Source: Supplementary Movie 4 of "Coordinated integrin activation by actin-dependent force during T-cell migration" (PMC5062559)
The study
The authors put a FRET tension sensor (mTFP1 and mVenus joined by an elastic linker) into the cytoplasmic tail of integrin LFA-1 (αLβ2) and film human Jurkat T cells, which also keep their normal LFA-1, on coated glass.

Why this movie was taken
It compares versions of the β2 sensor TS5. The F754A mutation is meant to inhibit talin binding and F766A kindlin binding. Cells are on ICAM-1, the LFA-1 ligand, with the chemokine SDF-1α. Live TIRF images show the FRET ratio, corrected for photobleaching, in an inverted heat map: presumably warmer colours mean lower FRET (more tension) and blue higher FRET (less tension). Black is masked background. Clips seem to play one after another, with title cards (the first reads "Movie 4a"); which constructs appear, and in what order, is not certain. The last is labelled "b2-TS5-F664A", probably a misprint for one of these mutants. One frame per 15 s, clock at upper left, last reading 600 s. Scale bar 5 µm.

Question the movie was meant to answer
Do the level and pattern of the FRET signal in the β2 tail differ between sensor versions as cells move on ICAM-1?

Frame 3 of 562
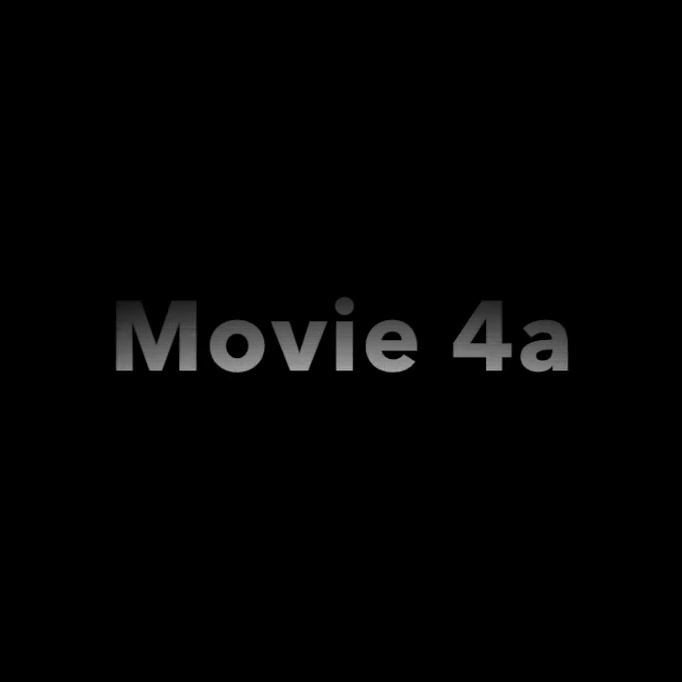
The system is a crawling T cell and the integrin that grips its substrate. LFA-1, an αLβ2 heterodimer, binds ICAM-1 outside the cell, while the β2 tail recruits talin and kindlin inside. From other work, talin links that tail to actin, so actin flowing rearward from the leading edge pulls on the tail while immobilised ICAM-1 resists; that opposed pull is thought to stabilise the extended, high-affinity integrin. Kindlin cooperates with talin in activation. SDF-1α, acting through CXCR4, promotes both actin-driven polarity and integrin activation.

The TS5 sensor sits within the β2 tail, where force should stretch its linker, separate mTFP1 from mVenus and lower FRET. If talin and kindlin are needed to load the tail, F754A and F766A should each leave FRET higher and flatter across the contact than the intact sensor does. The Jurkat cells retain normal LFA-1, so they can probably still adhere and crawl when the mutant sensor carries little force, which helps separate tension on the sensor from migration itself.

No cell is visible yet: the frame holds only the "Movie 4a" title card, so adhesion, polarity and tension remain unknown, as does the construct coming first.

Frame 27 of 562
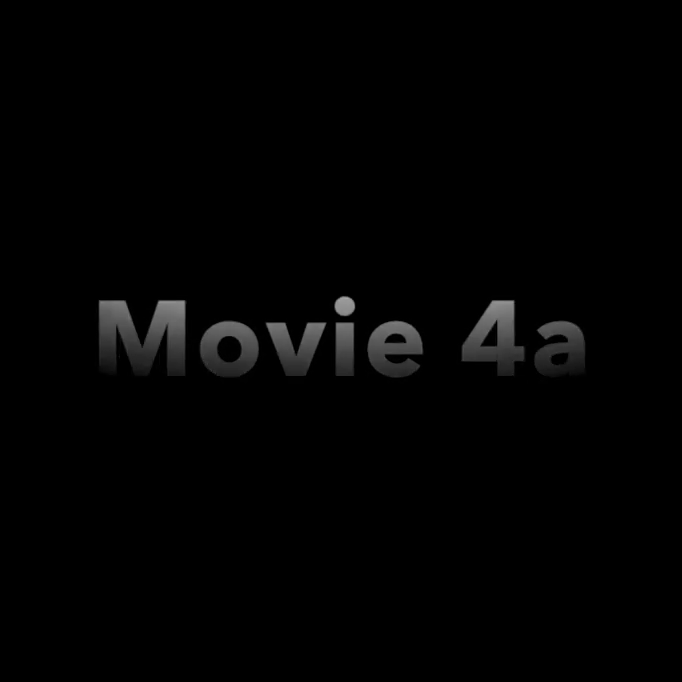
No T cell or sensor signal has appeared yet: the title card is only fading out, so this interval adds no evidence about LFA-1 tension or migration, and no experimental time can be read from it.

One point matters for reading the cells when they come. Each pixel of a FRET map averages many β2 tails, probably a mix of integrins bound to ICAM-1 and pulled by actin, and others that are unbound or uncoupled and diffuse freely in the membrane. A modest fall in FRET could therefore mean a few strongly loaded integrins or many weakly loaded ones. A mutation that blocks an adaptor could raise the average simply by reducing the fraction engaged, without changing the force on each remaining link.

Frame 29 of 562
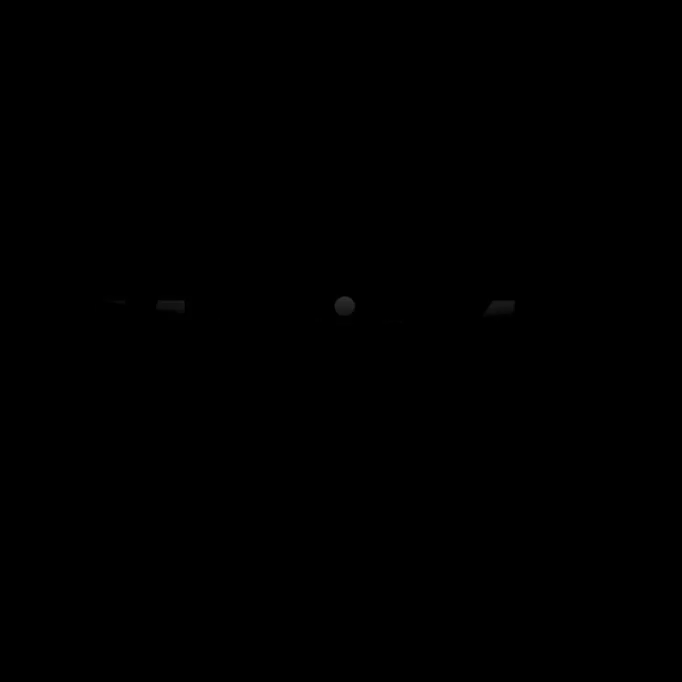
No T cell or LFA-1 sensor signal is visible yet: the last traces on the dark field are remnants of the title lettering, including the round dot, not cells or adhesions. This interval therefore says nothing about integrin tension, and the first construct is still unidentified.

When cells do appear, TIRF will report mainly the sensor in membrane lying within roughly 100–200 nm of the ICAM-1-coated glass. A part of the cell that lifts away, such as a raised leading edge or a detaching rear, could drop below the mask while remaining part of the cell. The visible outline will thus be closer to a footprint of near contact than to the whole cell, and a change in its area could mean spreading or peeling rather than a change in tension on the β2 tail.

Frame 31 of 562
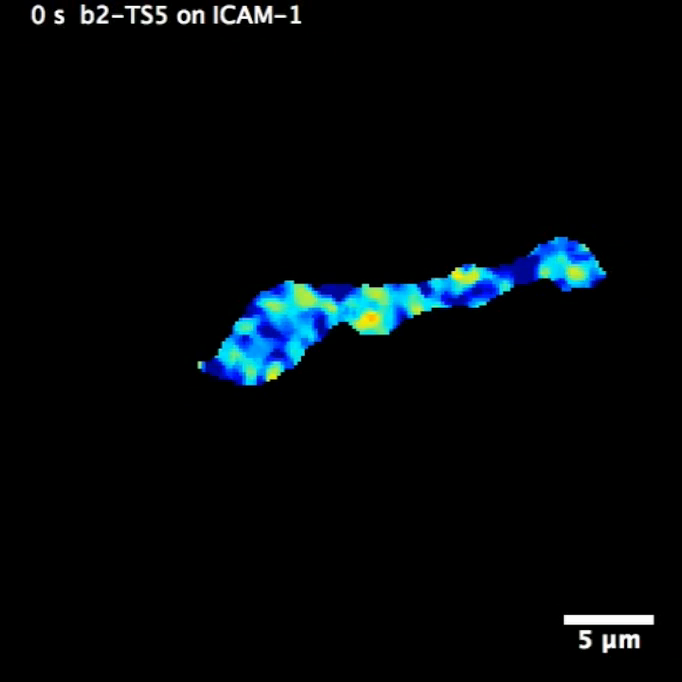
The first T cell carries the intact β2-TS5 sensor, so it sets the reference for the talin- and kindlin-binding mutants. It is already stretched over ICAM-1 at 0 s, with a contact about 23 µm long but only about 60 µm² in area: a broad pad at one end, a narrow body, and a small expanded foot at the other. This shape suggests a polarised cell, probably with a spread leading lamella and a trailing uropod still attached, but only movement will show which end leads.

The FRET signal is uneven. Micron-scale patches of lower FRET sit among higher-FRET membrane, the strongest in the mid-body, with others along the narrow part, in the foot and at the pad's edges. Such patches could be clusters of ICAM-1-bound integrins pulled by actin, with less-engaged LFA-1 between them. Ratio noise where the sensor is sparse could also give a mottled map, so persistence across timepoints matters. The clock still reads 0 s, so no dynamics can be read yet.

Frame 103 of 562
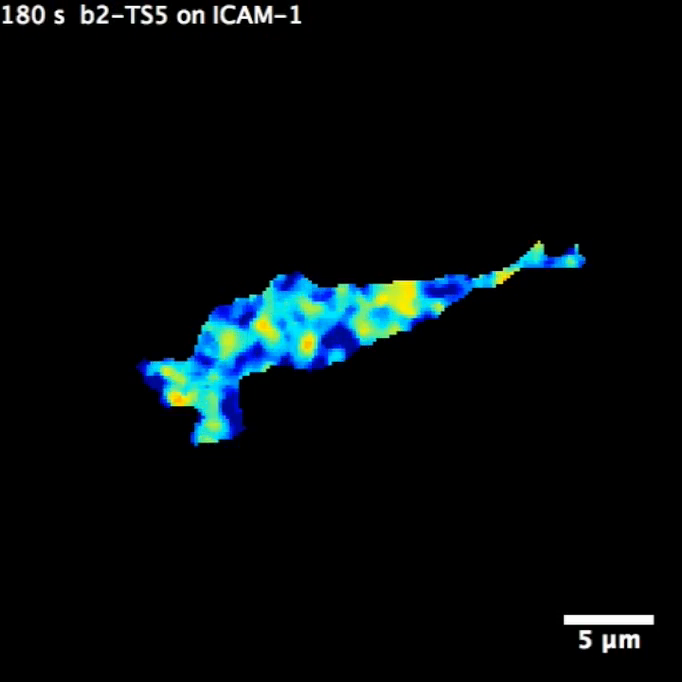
The T cell now shows its polarity: the broad end leads and the narrow end is the trailing uropod. For about 120 s the leading edge does not advance, while the former neck widens, the rear foot shrinks and the tail tip comes in by about 2–3 µm. The cell body is probably being drawn forward by rear actomyosin contraction. From 120 s the front puts out new contacts, first a hooked side lobe and then, at 180 s, a forked front about 3 µm ahead, as if it were testing directions, probably by local actin polymerisation. The tail is missing from the footprint at 150 s, returns at 165 s as a separate foot at its old place, and is joined to the body by a thin strand at 180 s, so it probably lifted below the mask rather than detaching and regrowing.

Low-FRET patches recur at the front edge, in the mid-body and in the tail, but their pattern does not carry over even to the next timepoint 15 s later, including while the cell is nearly stationary. Either LFA-1 links load and release within 15 s, or much of the mottling is ratio noise; these frames cannot tell which. No stable front-to-rear tension gradient is evident.

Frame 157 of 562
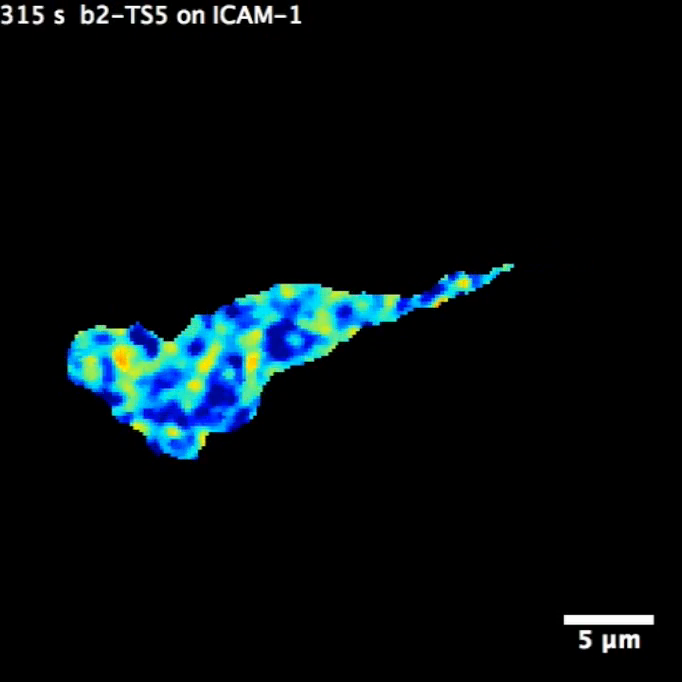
The T cell now advances in a step: the front reaches about 4 µm farther between 195 and 225 s, then stalls for the next 90 s while its contact widens. The new lobe starts as a narrow extension beside a second, broader lobe, and by 315 s both have merged into a wide, still notched front. Probably a burst of actin polymerisation extends the membrane, and LFA-1 binding to ICAM-1 then secures and broadens it. The tail tip ends about 4 µm closer in, but not smoothly: it is about 2.5 µm in by 225 s, then comes and goes by about 2 µm as its thin end drops out of the footprint and returns. Contraction and release at the rear roughly match the front's gain, so the cell stays about 25–27 µm long while its whole contact grows from about 80 to 100 µm².

The new lobe has average or higher FRET through 270 s, with a few low-FRET spots, then reads lower on average by 285–315 s. This could mean that new contacts load only after integrins engage actin, but the cell's overall ratio also swings between timepoints and the patches still reshuffle completely, so one lobe is weak evidence.

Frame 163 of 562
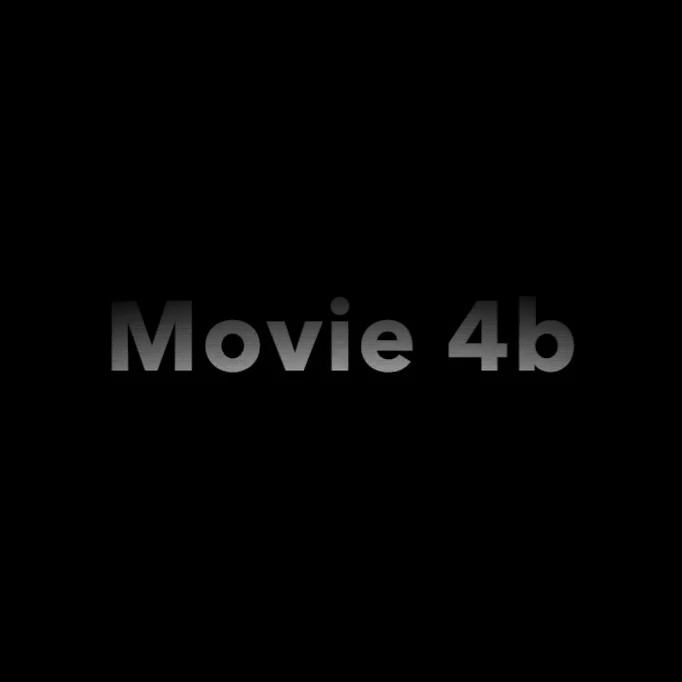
No T cell is in view now: the intact-sensor clip has given way to the "Movie 4b" card, so the 315 s timepoint is the last we have of that cell and the next construct is not yet named. The change marks a new recording, not detachment of the cell.

The reference cell leaves two things: it crawls by stepwise front extension and tail retraction, and its FRET map is strongly mottled across the whole contact in a pattern that is entirely redrawn every 15 s. That is not yet a baseline for tension. If the patches reflect talin- or kindlin-dependent pulling with fast turnover, a mutant sensor should show fewer or weaker low-FRET spots. A brighter or more densely labelled cell would also look smoother, however, whatever its load, so weaker mottling alone would not prove lost pulling; a shift of the whole ratio toward higher FRET should come with it. One cell per construct can only illustrate such a difference, since Jurkat cells vary in spreading and sensor expression.

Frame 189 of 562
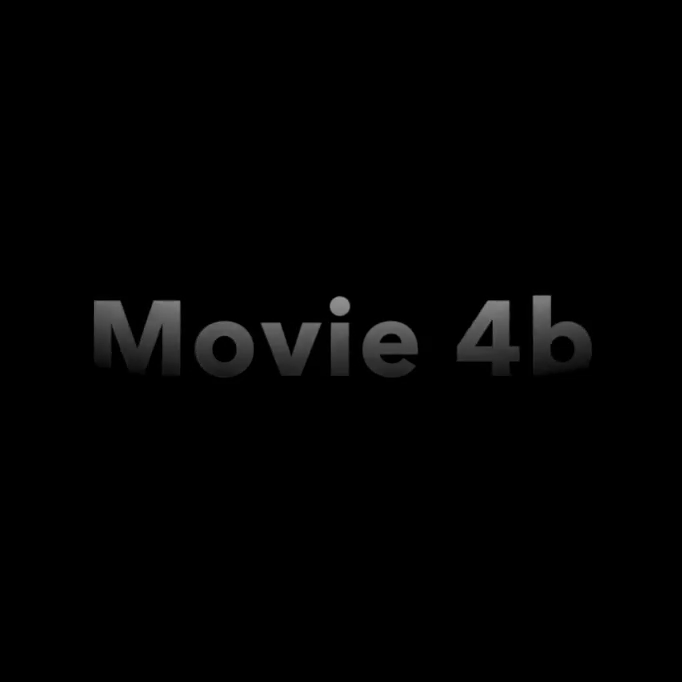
No T cell or sensor signal has appeared yet: the "Movie 4b" card is only fading out, so this interval adds nothing on LFA-1 tension, and the second construct is still unnamed.

The two mutations should not necessarily act alike. From other work, talin's head binds the membrane-proximal NPxF motif of the β2 tail, which includes F754, while its rod binds actin. F754A should therefore remove a direct force-bearing link. Kindlin binds the more distal motif, which includes F766. It mainly helps talin activate and cluster integrins, although its partners may also reach actin. F766A might therefore leave some tails loaded, but fewer of them or for shorter times. If the next cell carries a mutant, its mean FRET and the abundance of low-FRET patches should be judged separately. Migration alone will tell us little about the sensor, since normal LFA-1 can still provide traction.

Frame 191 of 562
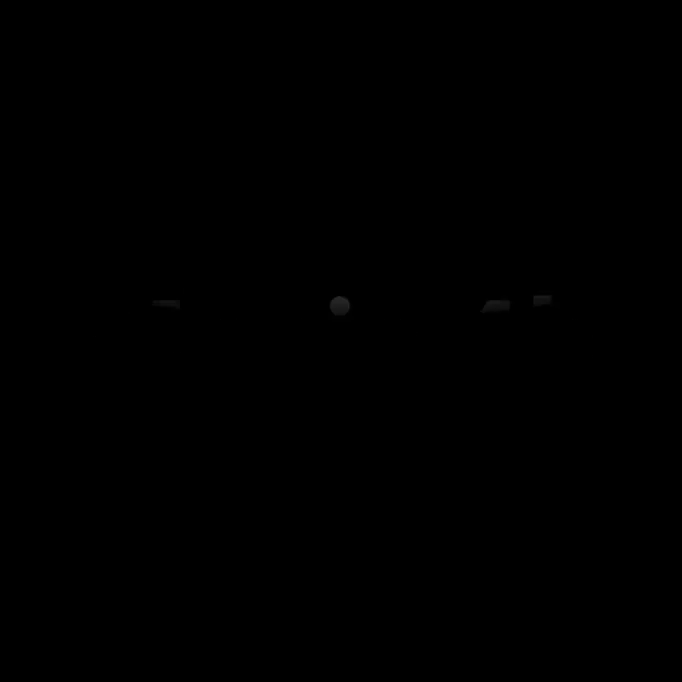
No T cell or LFA-1 sensor signal has appeared yet: only the last remnants of the "Movie 4b" lettering remain, so this interval adds no evidence about tension or migration, and the second construct is still unidentified.

One alternative should be kept in mind for the next cell. FRET can also pass between neighbouring β2 tails when sensors crowd together, so clustering could raise the ratio without any drop in force. If kindlin helps cluster LFA-1, F766A might reduce this crowding and slightly lower FRET, partly hiding the rise expected from lost tension. A higher ratio in a mutant cell would therefore fit reduced pulling on the tail, but differences in sensor density between cells could contribute, and the ratio map alone cannot separate the two.

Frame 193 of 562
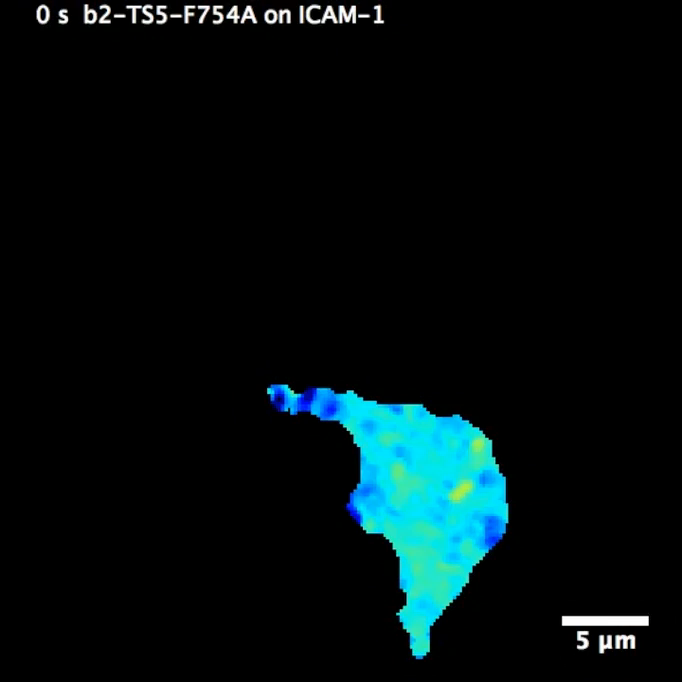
The second T cell carries the talin-binding mutant, β2-TS5-F754A, and its sensor signal is far more uniform than the intact one's, but not higher in FRET. Most of its contact sits at an intermediate level, with only small lower-FRET spots in the body. Both extremes of the reference cell are missing: the strong low-FRET patches and also the very high-FRET membrane between them. If both clips share one ratio scale, the typical FRET here is even somewhat lower than in the reference cell. Loss of talin pulling should raise FRET, so this is not the simple shift expected. The evenness could mean that few of these β2 tails are strongly loaded, or that the sensor is brighter or denser here and its ratio less noisy.

The highest FRET lies in a narrow arm about 5 µm long and at a few points along the edge. Those β2 tails could be the least loaded, but thin, sparsely labelled margins also give the least reliable ratios.

The cell is still spread over roughly 14 by 16 µm with two tapering ends, probably because its normal LFA-1 still binds talin and supports adhesion. At 0 s, neither the leading end nor the stability of this pattern can be judged.

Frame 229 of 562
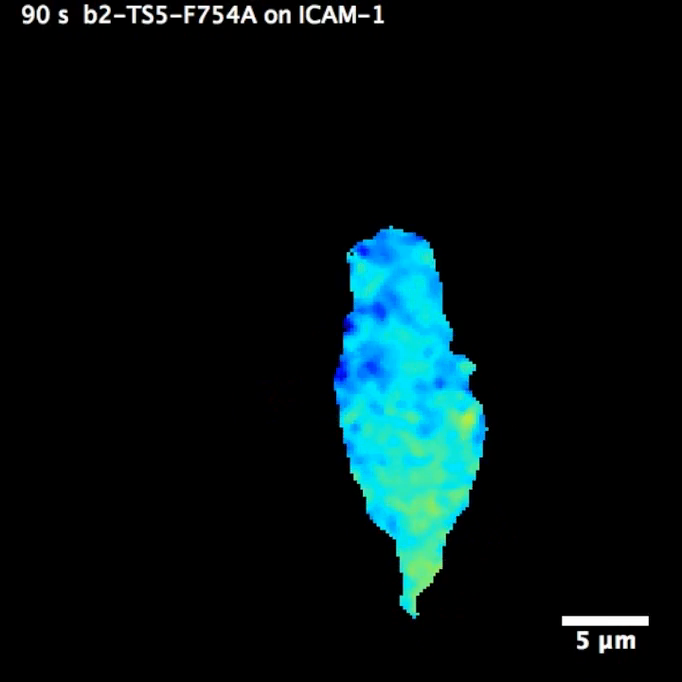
The T cell polarises and crawls quickly although its sensor cannot bind talin normally, so traction probably comes largely from its normal LFA-1. The thin arm gives way by 15 s to a broader lobe that turns away from the tapered tail, outlasts a small rival protrusion and becomes the front. It advances about 9 µm in 90 s, slowing briefly near 45 s, probably by actin polymerisation. The tail nets only about 2–3 µm, so the cell lengthens to about 23 µm, and its contact grows by about a third, from roughly 90 to 120 µm²: it is extending faster than it releases.

The FRET map is no longer even: from about 30–45 s the front reads higher FRET and the rear slightly lower, and the difference then holds. This mild gradient could mean somewhat more load toward the tail, perhaps through kindlin or residual talin binding, but sensor crowding or ratio bias in the thin front could also produce it. Strong low-FRET patches remain absent, apart from small spots at 30 and 45 s. That fits weaker pulling on a tail that cannot hold talin, but it would also be expected of a cell whose sensor simply gives a cleaner ratio.

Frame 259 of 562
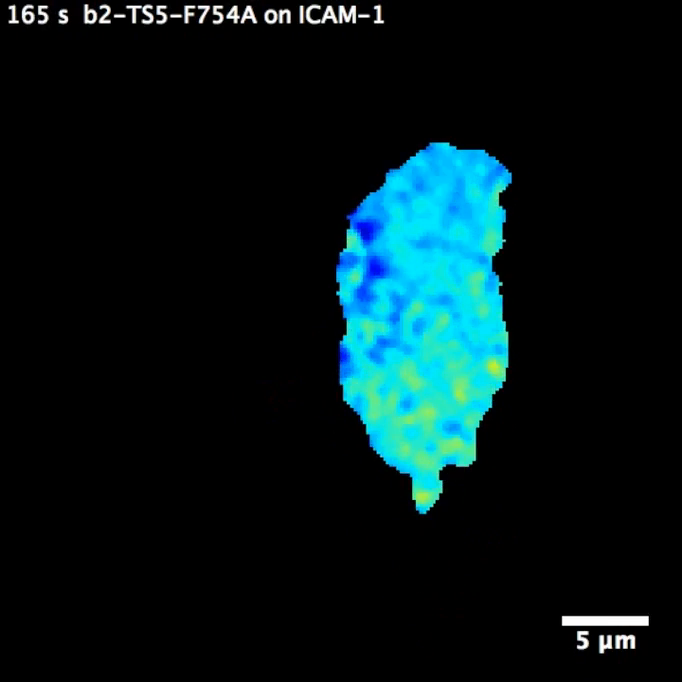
The talin-binding-mutant cell moves from stretching to whole-cell advance. Its front pauses until about 105 s while sending out a thin side arm, whose far end shows only as a detached scrap, so part of it was probably lifted off the glass. By 120 s the arm is a stub, and the front fills in and broadens from about 5 to 8 µm, bearing slightly toward that side. The front gains about 5 µm over 75 s. The tail holds until 105 s, then nets about 6 µm forward, probably by rear contraction and release of endogenous LFA-1 bonds. Its strand drops from the footprint at 120 s and returns at 135 s, so it had not yet retracted.

The mild gradient persists, with higher FRET in front and slightly lower FRET behind. Because it survives broadening of the front, narrow-margin artefact is a less likely cause, though uneven sensor density remains possible. Strong low-FRET patches are still absent, so turning and advancing do not visibly load this sensor strongly.

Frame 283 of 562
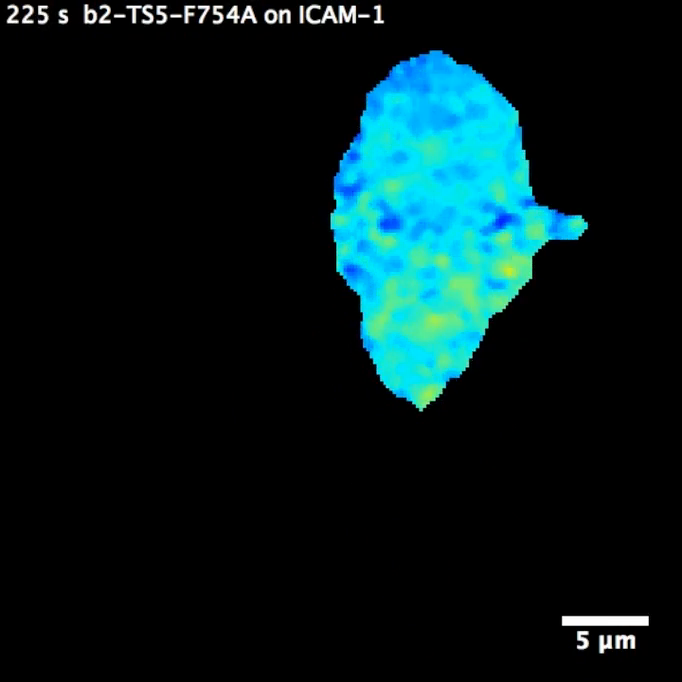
The talin-binding-mutant cell has settled into steady gliding, with front extension no longer coming in bursts. The front gains about 1.3 µm every 15 s, roughly 5 µm in all, and stays smooth and broad. The rear releases unevenly: the tail strand leaves the footprint between 165 and 180 s, shifting the rear margin about 4 µm. It does not return this time, so it has probably detached and been drawn in, and the rear then creeps another 2 µm. From 195 s the mid-flank starts a side protrusion that becomes a 3 µm arm by 225 s, probably through local actin polymerisation, but the cell does not turn toward it.

The mild FRET gradient travels with the cell: glass once under the midbody now lies under its lower-FRET rear. The gradient therefore reflects cell polarity rather than a patch of substrate, though whether it is load or sensor density stays open. Strong low-FRET patches remain absent, even as the tail releases.

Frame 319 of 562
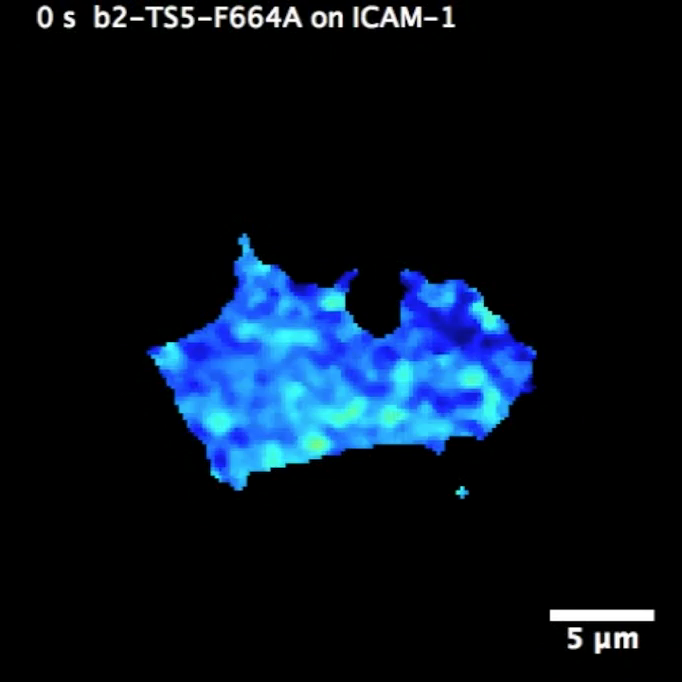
The third T cell probably carries the kindlin-binding mutant: F754A has already been shown, so the "F664A" label is most likely a misprint for F766A. At 0 s most of its contact reads high FRET, higher than the talin-mutant cell and as high as the lowest-loaded moments of the reference cell, with only scattered intermediate spots and no strong low-FRET patches. That would fit fewer β2 tails engaging ICAM-1 and actin without kindlin; in mouse T cells a different mutation of the β2 kindlin site weakens single LFA-1–ICAM-1 bonds (PMC8826073). But the reference cell's overall ratio overlaps this level, this is one timepoint, and the clip is rendered in a slightly different palette, so a shared ratio scale is not assured. The map cannot yet rank the three sensors by load.

The cell is still spread about 19 µm, with pointed corners joined by straight or inward-curving edges, as if endogenous LFA-1 anchors the corners while cortical contraction draws in the margin between them. A notch about 3 µm deep could separate two protrusions or mark lifted membrane. FRET is slightly lower along the long edge opposite, but polarity cannot be judged at 0 s.

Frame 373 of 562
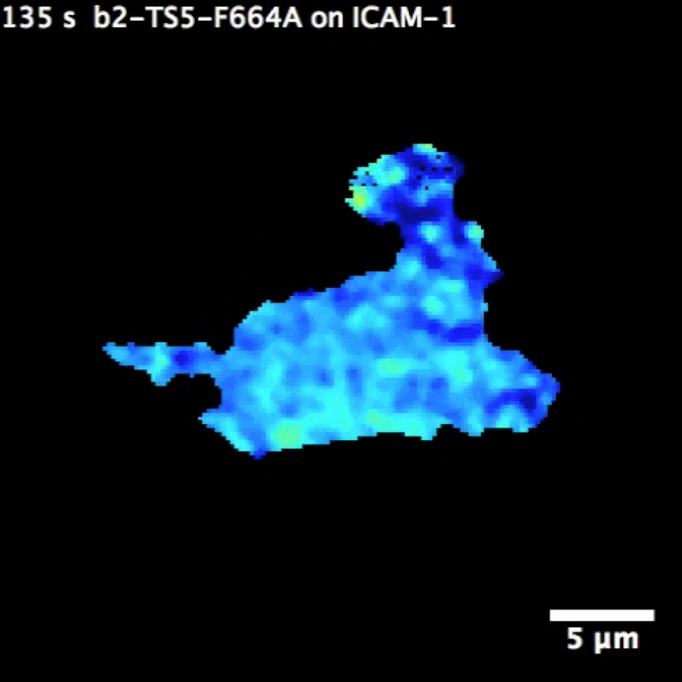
The probable kindlin-binding-mutant cell probes several directions without yet moving as a whole. One flank closes its notch by 15 s and, after a small finger at 30 s, pushes out a broad lobe about 2–3 µm by 45 s, which then narrows and slips back slightly until 105 s as a concave edge separates it from a neighbouring lobe. Within the next 15 s the narrowed lobe reaches almost 4 µm farther and ends in an expanded head, hooked by 135 s. Actin polymerisation probably drives it, although membrane already extended above the glass and then landing could also make so sudden a gain. The opposite end also probes: a small foot reaches out about 2–3 µm by 30 s, is pulled back by 75 s, reaches out again at 90 s and is back at 120 s before a thin strand extends at 135 s. Repeated extension and withdrawal marks it as a weakly held protrusion rather than an anchored tail.

The body shifts toward intermediate FRET between 0 and 15 s and then stays there, so the first timepoint was not typical. Protrusions read mostly higher FRET than the body, as in the talin mutant, perhaps reflecting fewer loaded tails or sparser sensor. The head's low-FRET spots border gaps in its mask, so signal there is weak and they are poor evidence of tension.

